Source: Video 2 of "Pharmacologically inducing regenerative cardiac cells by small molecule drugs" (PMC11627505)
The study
The authors make cardiomyocytes (heart muscle cells) from human embryonic stem cells, purify them in glucose-free medium with lactate, and replate them. They then treat them with a two-compound mix called 2C: CHIR99021 (10 µM, a GSK3 inhibitor that activates Wnt signalling) and A-485 (0.5 µM, an inhibitor of the p300/CBP histone acetyltransferases). They test how the cells' identity and behaviour respond during treatment and after it ends.

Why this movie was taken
It shows cells given 2C for 60 h, then cultured without 2C in cardiomyocyte medium for another 3 days ("60h+3d"). It is a single field of living cells in a dish, apparently phase contrast, with no fluorescent marker, so the colour tint carries no information. The stem cell line is not named for this movie (the paper uses H9 and HUES7). No clock is printed, and the frame interval and real duration are not stated. Scale bar 100 µm.

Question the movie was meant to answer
What do the cells look like, and what, if anything, do they do, 3 days after 2C is removed?

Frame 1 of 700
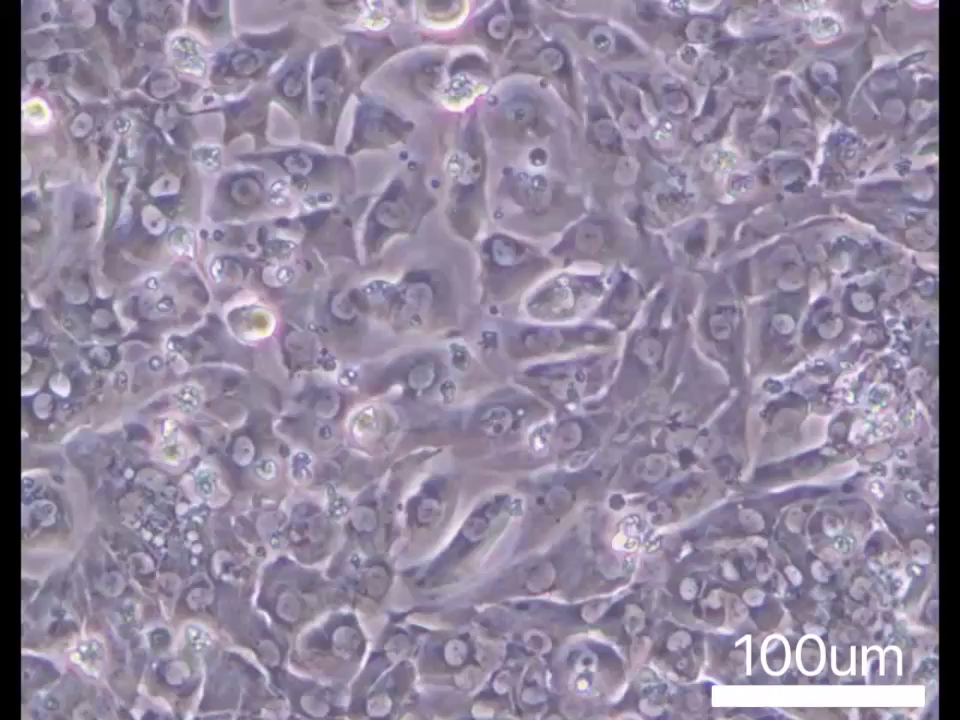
These are human cardiomyocytes made from embryonic stem cells, three days after 2C was withdrawn. A cardiomyocyte normally beats by coupling membrane depolarisation to calcium release, which drives the sarcomeres to shorten; gap junctions spread excitation to its neighbours. Keeping that machinery depends on active cardiac genes, many of whose enhancers carry p300/CBP acetylation. A-485 blocks that acetylation, while CHIR stabilises β-catenin and, in other studies, pushes cardiomyocytes toward the cell cycle. Together they could plausibly weaken cardiac identity, so the test is whether the cells regain cardiac form and contraction once both drugs are gone.

The survivors form a nearly continuous, attached layer of mixed shapes. Some cells are broad and thinly spread, one near the centre reaching roughly 80 µm and apparently holding two nuclei; others are elongated or packed closely, with clear round nuclei. Granules and vacuoles gather beside many nuclei, and scattered refractile, rounded bodies are probably dying or loosely attached cells, perhaps a cost of purification, replating or treatment.

Phase contrast resolves no sarcomeres here, so shape alone cannot establish identity. Nor can one still frame show beating: repeated, reversible shortening in later frames would be the functional evidence.

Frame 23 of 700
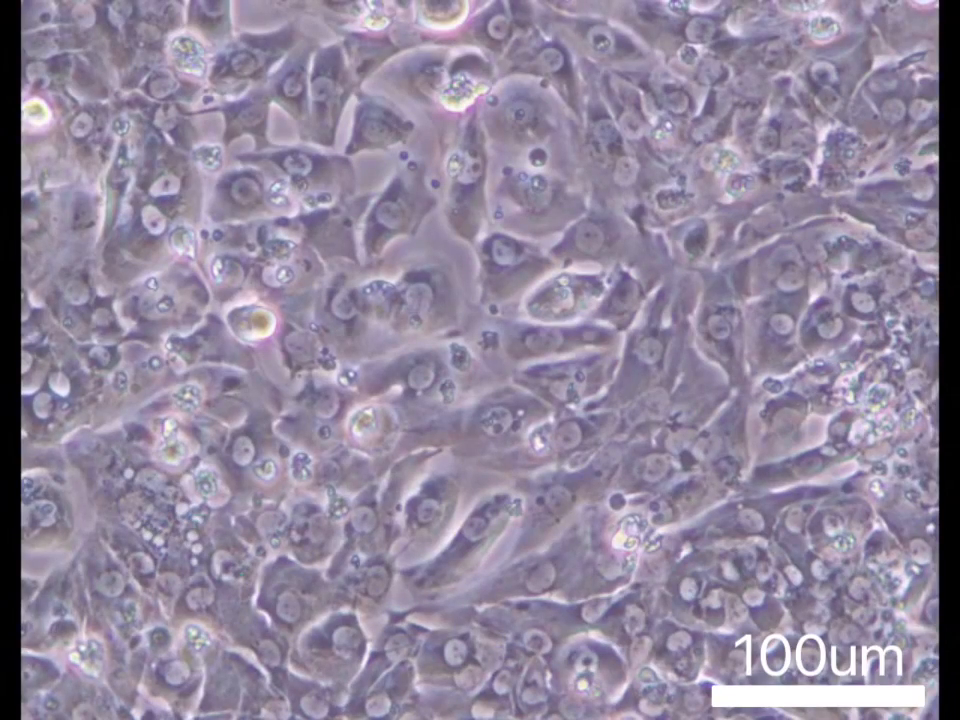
The cardiomyocytes begin a beat. They rest for about the first 15 frames, then from about frame 17 groups across the field start to pull together, and by frame 23 they have covered some three quarters of the full movement. Just above the tapering cells the dark-centred cell draws in and its neighbour's granules bunch. A group beside the thin, stretched cells moves by about a micrometre, while the lens-shaped cell barely moves. Neighbouring groups move toward different points, as cells shortening in several places would do; a shaken dish would carry every cell the same way.

Rest followed by such abrupt shortening fits an action potential that releases calcium and engages the sarcomeres, though none of these is labelled. If playback is close to real time at about 30 frames per second, most of the shortening takes only some 0.2 to 0.3 s, far too fast for migration or spreading. One onset does not make a rhythm, and relaxation has yet to be seen. It does suggest that, three days after 2C, excitation is coupled to contraction in at least part of this layer.

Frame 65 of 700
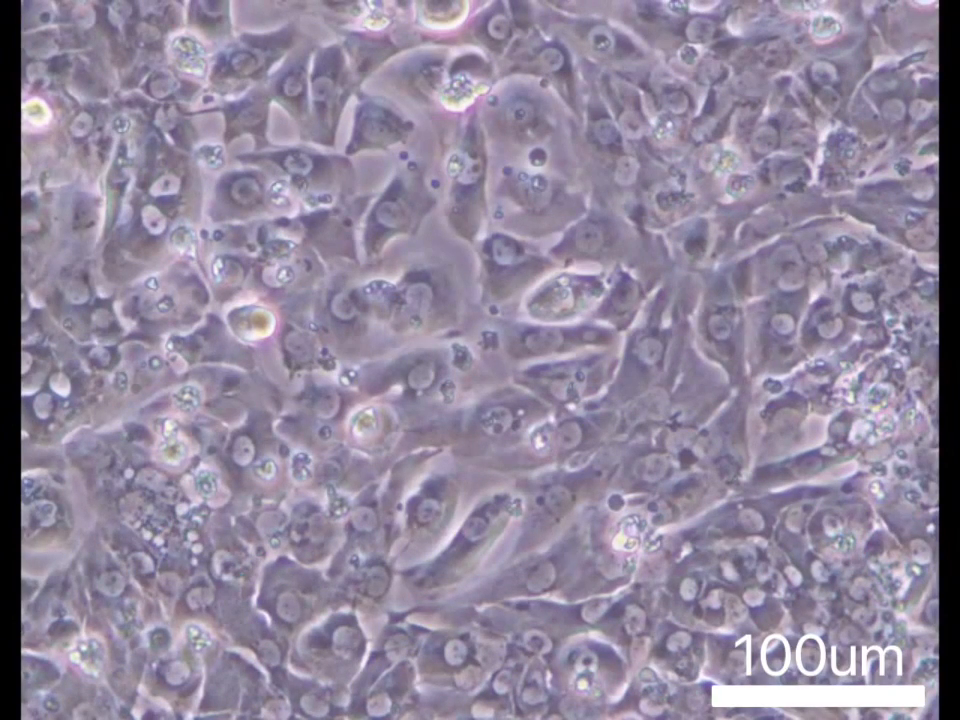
The cardiomyocytes hold their contraction and then relax, completing a first beat. The dark-centred cell stays narrow and its neighbour's granules stay bunched until the mid-30s; most of the layer recoils by about frame 45, and less than a fifth of the displacement is left at frame 65. At an assumed 30 frames per second the contraction lasts some 0.8 s at half height, followed by a slower tail. That fits cytosolic calcium being pumped away and cross-bridges detaching while adhesions and stretched neighbours draw the cells back.

Not all cells keep the same time. The crowded, vacuole-rich cells and those along the border beside them are first tugged slightly one way, then swing the other way about ten frames after the rest, and peak as their neighbours let go. Stem-cell-derived cardiomyocytes on rigid plastic show such multiphasic motion even when excitation is uniform, because unequal cells shorten and stretch one another (PMC9299844). Late shortening or passive rebound could explain it here. The return to the starting shape argues for elastic recoil and against lasting retraction.

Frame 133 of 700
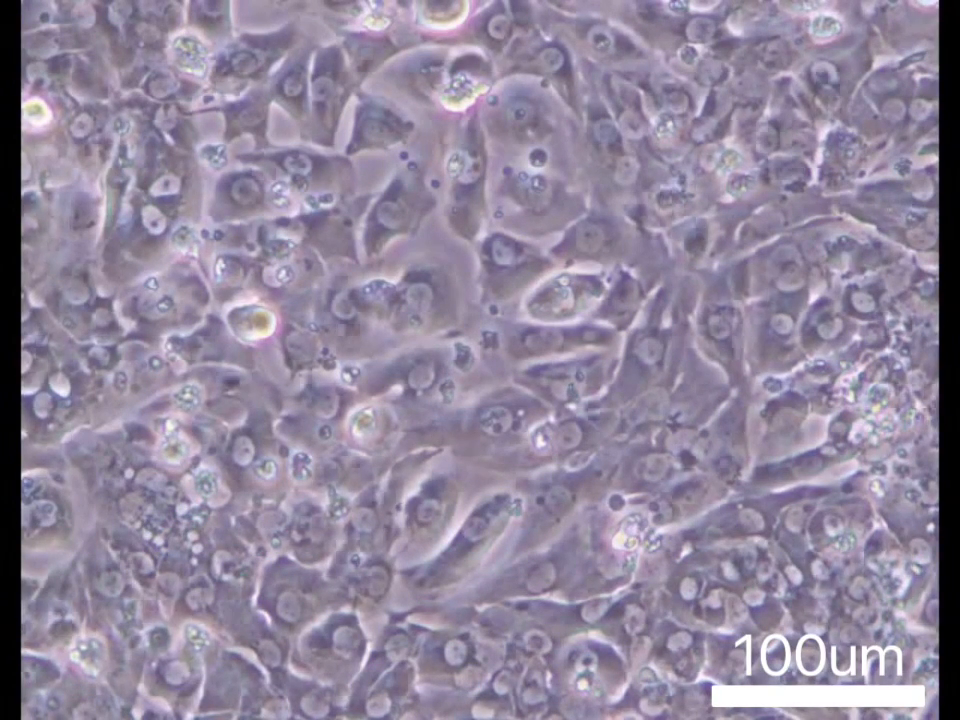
The cardiomyocytes finish relaxing, rest, and start a second beat. The last of the recoil fades by roughly frame 75, and the layer then keeps its shape until about frame 125. Over the final eight or so frames the cells above the tapering cells are drawn together again, and groups elsewhere move toward the same points as in the first beat, reaching about three quarters of full movement by frame 133. The two onsets lie some 108 frames apart, or 3.6 s if playback is 30 frames per second. A long rest that ends abruptly fits slow pacemaker depolarisation reaching threshold, although voltage is not visible here.

Some loose refractile clusters have also crept by a micrometre or two since the movie began, while the nuclei beneath them come back to almost the same place after each pull. They are probably dying cells or fragments carried by slow flow of the medium, since a contraction would return them along with the layer.

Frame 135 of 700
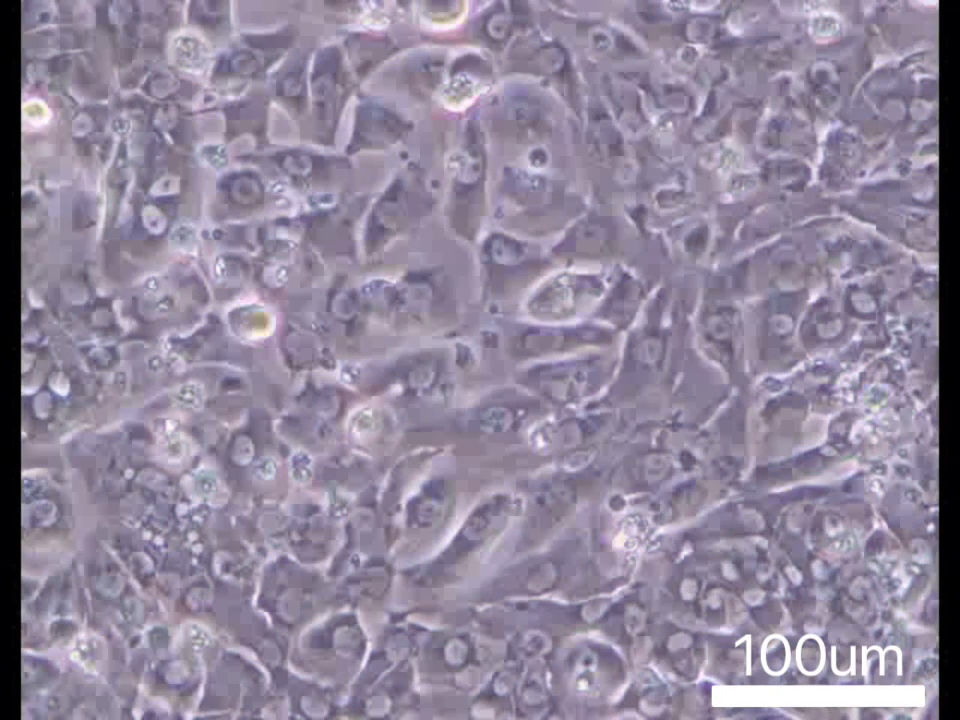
The cardiomyocytes are close to the peak of the second contraction. Over these two frames the cells around the dark-centred cell and those beside the thin, stretched cells remain drawn together, within a few per cent of their largest displacement in some groups and still tightening in others. At an assumed 30 frames per second this is only 70 ms, so the shortening, which began near frame 125, has taken about 0.3 s to reach this point. That fits sarcomeres working while cytosolic calcium is still high, though calcium is not visible.

Nuclei and granules in the thin cells look smeared and some borders blocky, which is loss of video detail and not loss of organelles. Because the picture degrades here, the exact extent of movement at this frame is uncertain; the same direction of pull was already present in the sharper frames just before.

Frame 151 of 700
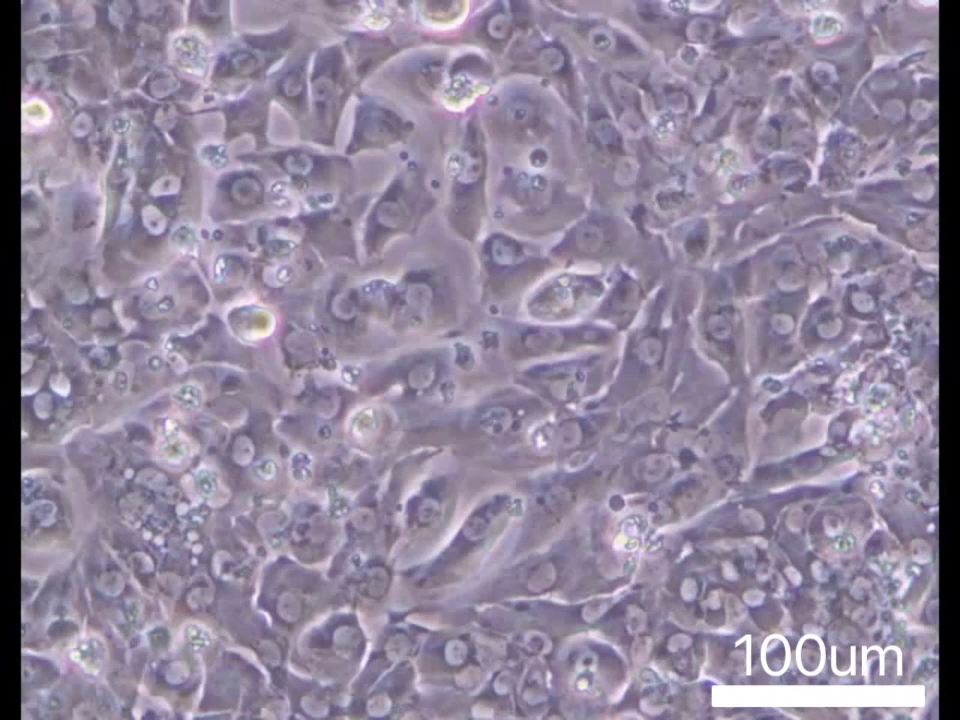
The cardiomyocytes hold their second contraction and begin to let go. The layer stays drawn in until about frame 145, then recoils to roughly half by frame 151. The dark-centred cell and the group beside the thin, stretched cells have mostly lengthened by then, whereas cells at the field margin far from the tapering cells are still almost fully displaced. Such uneven release probably reflects differences between cells in calcium reuptake, sarcomere content or adhesion, because a shared rhythm sets the onset but each cell relaxes at its own rate; none of these is labelled.

The broad, apparently binucleate cell is tugged by a few tenths of a micrometre at its end nearer the lens-shaped cell and then eases back. The lens-shaped cell moves by no more than about a tenth of a micrometre, so it is either hardly contractile or firmly anchored. Nuclei that had looked smeared are distinct again in nearly their old positions, so that fading was compression.

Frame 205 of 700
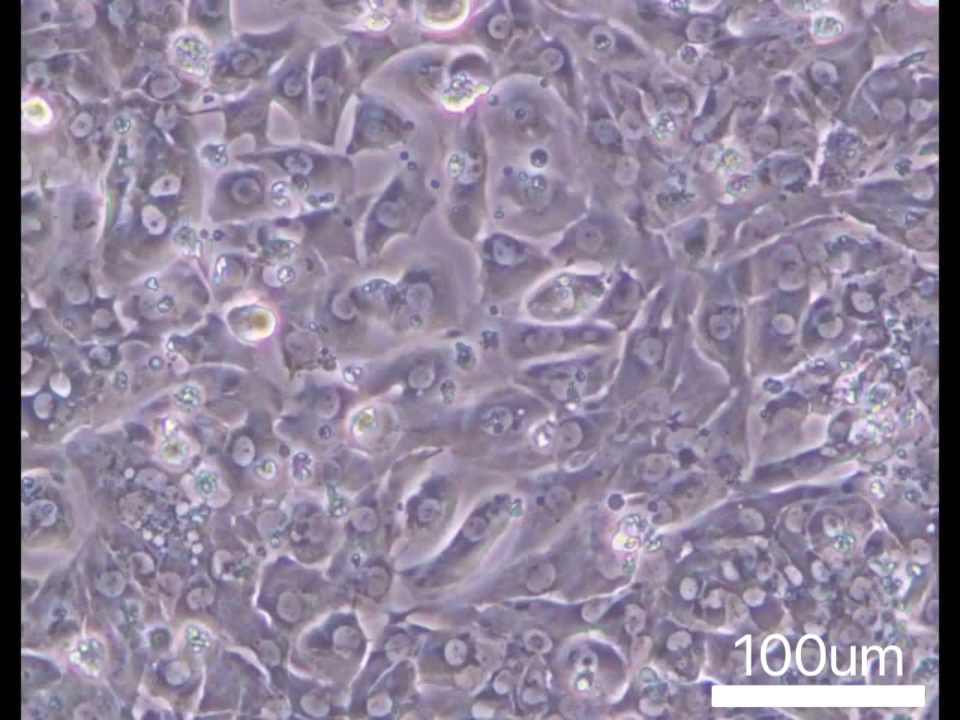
The cardiomyocytes finish relaxing and come to rest. Recoil continues quickly for some ten frames, then slows: about a fifth of the displacement is left near frame 170, and it is almost gone by the early 180s. From there to frame 205 the polygonal cell with the large central nucleus, its neighbours with bright oval nuclei and the cells above the tapering cells hold their positions. A fast release followed by a slow tail is what would be expected if most cross-bridges detach early while residual calcium and the stretched matrix settle more slowly; neither is visible here.

The quiet is a diastolic pause between beats, so it does not mean that contraction has failed. At an assumed 30 frames per second the resting part is under a second so far. If the rhythm of the first two beats holds, the next should begin near frame 233. The pause also gives a useful baseline: with no beat under way, positions in the layer stay steady to within hundredths of a micrometre, well below the movement during a beat.

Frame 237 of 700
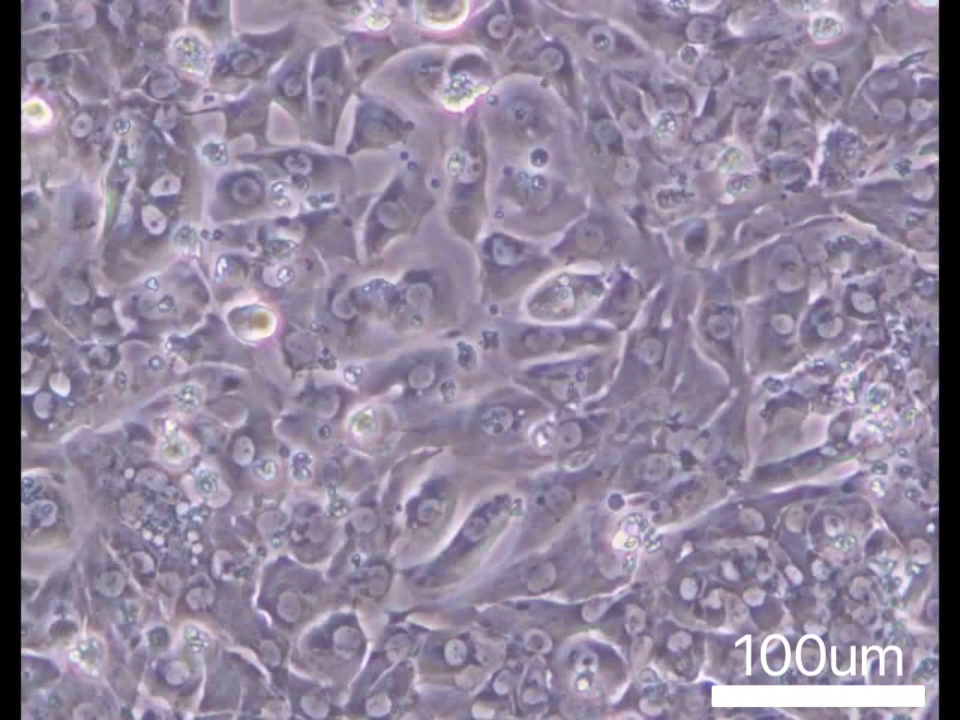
The cardiomyocytes contract for a third time. After resting to about frame 227, the small, dark-centred cell just above the tapering cells narrows and looks darker, and its neighbour's granules sharpen and bunch; a cell that shortens also thickens, which changes its phase contrast. The pull is not confined to this patch. Groups near the thin, stretched cells, beyond the polygonal cell and at the field margins move at almost the same time, the strongest by about a micrometre, reaching some four fifths of their full movement by frame 237. The polygonal cell itself shifts by about 0.2 µm, probably tugged by its neighbours, and the lens-shaped cell hardly at all.

The onset falls about 104 frames after the last, 3.5 s if playback is 30 frames per second, so a regular rhythm is emerging. Movement that starts together in separate groups, each toward its own centre, suggests excitation shared through cell contacts, though a few strong cells pulling the rest could add to it.

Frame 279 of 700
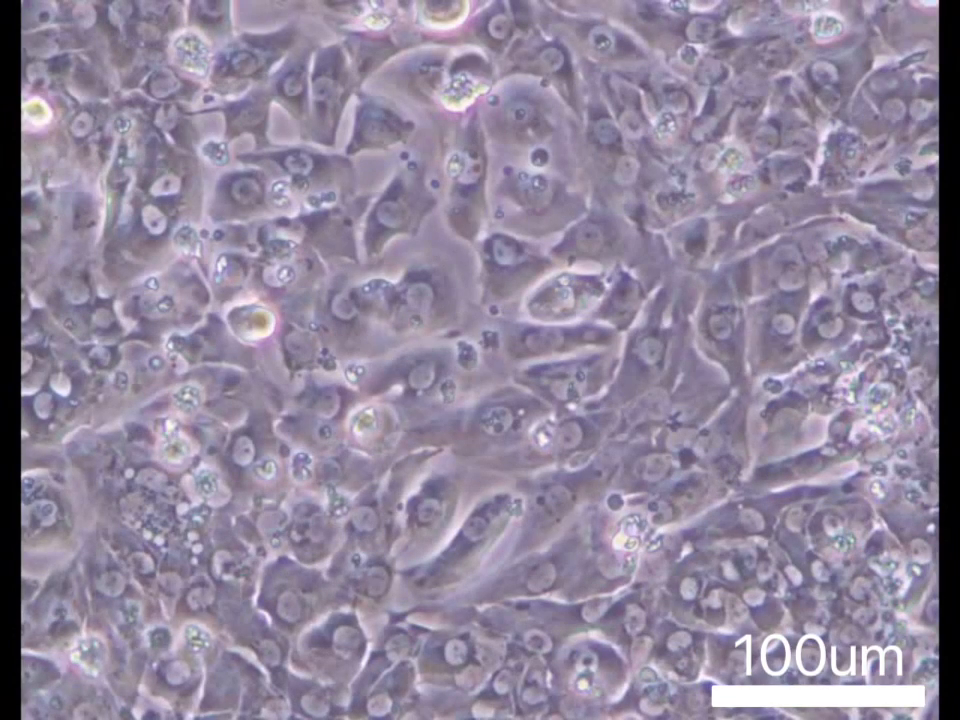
The cardiomyocytes reach full contraction, hold it and relax, completing a third beat. The layer peaks by about frame 240, stays drawn in until the low 250s, and has recoiled halfway by about frame 255. By frame 279 well under a tenth of the displacement remains: the dark-centred cell is broader and less compact, and its neighbour's granules have lost their bunched look. Shortening followed by return is what a twitch predicts, as calcium reuptake lets sarcomeres lengthen and adhesions pull the cells back.

Elsewhere the return is shared. The end of the broad, binucleate cell near the lens-shaped cell slides back by about 0.4 µm, the polygonal cell by about 0.2 µm, and margin cells by more than a micrometre. The crowded, vacuole-rich cells again reach their furthest point several frames after most others, as in the first beat. The contraction is therefore spread through the layer but uneven in strength and timing, perhaps because sarcomere content, coupling or adhesion differs from cell to cell.

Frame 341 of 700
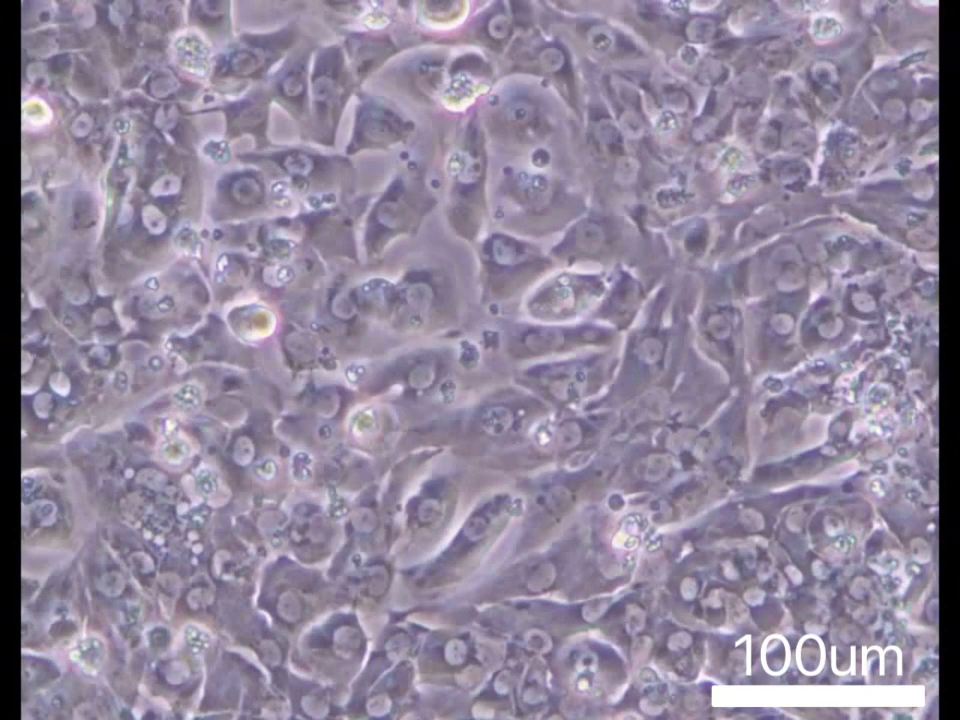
The cardiomyocytes rest and then contract a fourth time. The layer stays quiet until about frame 331; the dark-centred cell above the tapering cells then becomes narrower and darker, the granules in the neighbouring cell bunch, and groups across the field move toward the same points as before. By frame 341 the movement is at about four fifths of its peak. It develops within about ten frames, roughly 0.3 s if playback is near 30 frames per second, which fits calcium-triggered sarcomere shortening.

The onset lies about 104 to 106 frames after the third, much like the earlier gaps. So steady a spacing points to one dominant pacemaker that sets the time for this whole field, or to a site outside it whose excitation spreads in; independent pacemakers in each patch would be expected to drift apart. Strength still varies widely. The lens-shaped cell barely moves, and the broad, binucleate cell moves mainly at one end, so the cells share a rhythm but probably not equal contractile force.

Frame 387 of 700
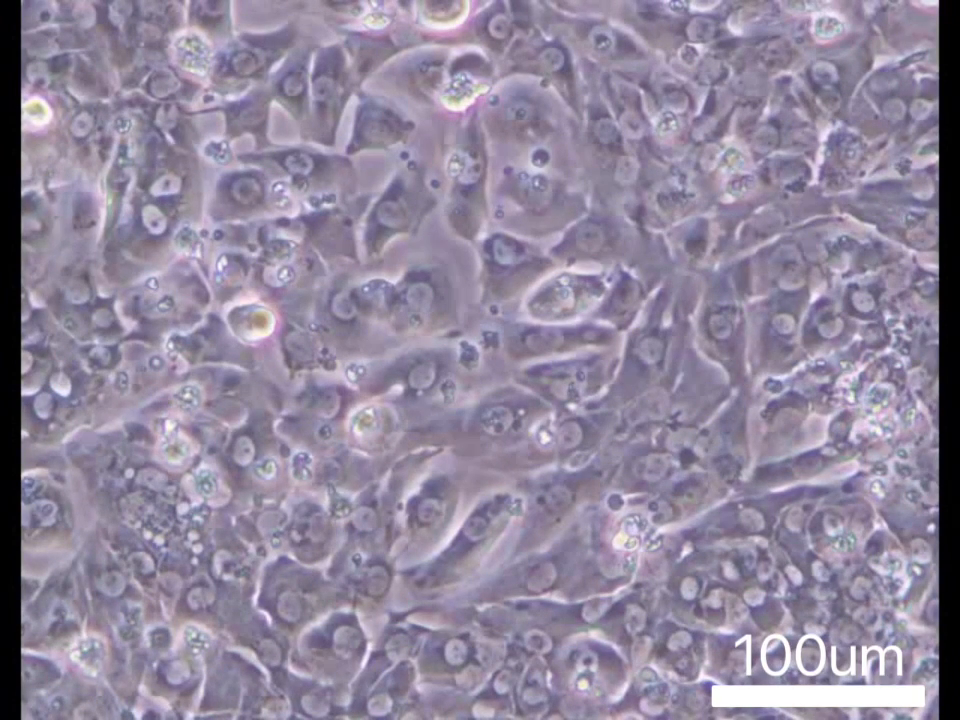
The cardiomyocytes complete their fourth beat. They reach full contraction near frame 345, hold it to about frame 357 and recoil halfway by about frame 361; by frame 387 only a few per cent of the displacement remains. The dark-centred cell is again broader and paler, with angular borders that look drawn out by its neighbours. This is what falling calcium would produce, probably through reuptake into the sarcoplasmic reticulum, as sarcomeres let go and stretched neighbours recoil, although neither calcium nor sarcomeres is visible here.

Other cells follow the same time course with smaller movements. The polygonal cell with the large central nucleus shifts by about 0.2 µm and returns, and the end of the broad, binucleate cell by about 0.4 µm, while the bright oval nuclei beside the polygonal cell stay almost fixed. Those fixed cells may be weakly contractile or balanced between equal pulls. The contraction lasts about 24 frames at half height, some 0.8 s if playback is 30 frames per second. The rhythm so far predicts the next onset near frame 440.

